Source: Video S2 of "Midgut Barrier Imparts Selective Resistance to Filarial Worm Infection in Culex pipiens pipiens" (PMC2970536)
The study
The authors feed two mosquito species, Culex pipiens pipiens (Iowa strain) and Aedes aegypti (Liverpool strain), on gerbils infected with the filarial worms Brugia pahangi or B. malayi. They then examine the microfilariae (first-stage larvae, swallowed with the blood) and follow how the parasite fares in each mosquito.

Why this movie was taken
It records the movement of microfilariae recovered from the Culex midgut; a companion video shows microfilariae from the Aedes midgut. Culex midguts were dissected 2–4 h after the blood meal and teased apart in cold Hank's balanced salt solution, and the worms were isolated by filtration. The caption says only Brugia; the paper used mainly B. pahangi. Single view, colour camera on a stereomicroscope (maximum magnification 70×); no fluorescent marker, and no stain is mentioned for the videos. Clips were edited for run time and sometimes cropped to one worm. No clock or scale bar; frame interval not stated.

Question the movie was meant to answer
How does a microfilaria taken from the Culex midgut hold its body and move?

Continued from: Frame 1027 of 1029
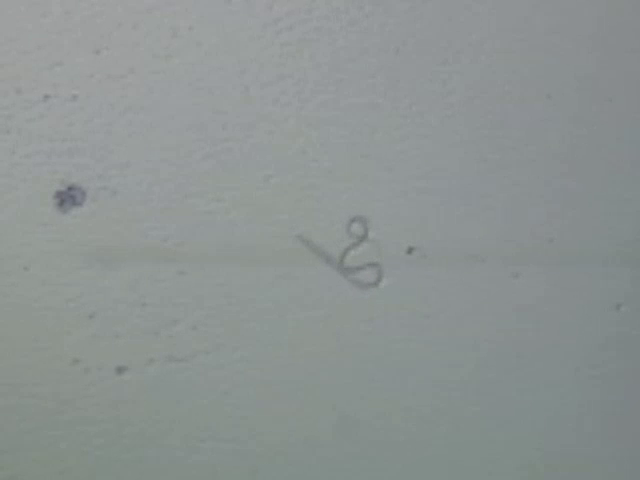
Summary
The microfilaria's lengthwise body-wall muscle bends a pressurised body, and cuticle and internal pressure probably straighten it again as the muscle relaxes. In an undulating nematode, coordinated contractions send smooth waves along the body. This worm instead flexes at separate places, in bursts divided by rests.

It begins with one mid-body bend (frame 1), tightens it (28) and opens it (67), then bends near the end without the faint extension (124) and relaxes (160). A three-bend fold follows (241), unfolds by steps (265–355) and ends in a tip curl and rest (355–400). The tip later flexes alone (493). The faint-extension end then bends (541), and the worm rests in a shallow arc (637–667). Activity resumes with an end fold (by 736), a mirrored three-bend posture (784), a bend near the opposite end (847) and an end hook (898). After a further pause it folds again (988) and coils tightly (1027). From the first rest to the last (160 to 968), its centre shifts by only about an eighth of a body length.

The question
The movie answers clearly for this worm, but only partly for *Culex*-midgut microfilariae in general. At rest the worm lies in a smooth, shallow arc, which bows one way around frames 160 and 968 and the other way around 400 and 667. When active, it makes one to three localised, often sharp bends joined by fairly straight stretches (1, 241, 784), holds them, and releases them, often quickly. Shape changes fill only about a quarter of the clip, and mid-body bends stay within about a hundredth of the body length of one place while held. No wave visibly travels along the body. It is not paralysed, since it can coil tightly (1027), and it is not permanently kinked, since the sites straightened again after earlier folds.

In the companion clip, the *Aedes*-midgut worm changes shape almost without pause, drifts across the field, and can pass a broad bend along its body. It also makes some sharp bends, so what sets this worm apart is the long holds, the fixed sites and the absence of spreading curves. With one edited clip per mosquito and no time scale, I cannot say how typical this is, how fast it is, or whether the *Culex* midgut caused it. In the related *B. malayi*, microfilariae mostly stay in the *Culex pipiens* midgut (PMC2781795), but this movie cannot show whether poor movement is the reason.

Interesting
First, folds recur at nearly the same sites, about two fifths and just over half of the body length from the end without the faint extension, and about a seventh from the other end. Their direction reverses as a set between frames 28 and 241, and again by 784. The worm may have rolled half a turn twice, or muscle activity may have switched sides at soft places in the cuticle. The recurrence and reversal are fairly certain, the cause is not. Higher magnification that follows an internal landmark would show rolling; electron microscopy of the cuticle, and bending relaxed worms with a micropipette, would test for softness.

Second, three mid-body folds were followed by flexion near the opposite end (124, 355, 847), though at two different places, and that end also flexed alone (493). Some ordered neural activation may survive without a visible wave. My confidence is low. Tracking curvature in unedited, high-speed recordings of many worms would test it.

Third, adjacent opposite bends relax separately (265, 847), suggesting independently controlled muscle regions. I am moderately confident, because slow mechanical recovery remains possible. Comparing recoil in drug-relaxed worms, or imaging muscle calcium if a reporter can be introduced, would help.

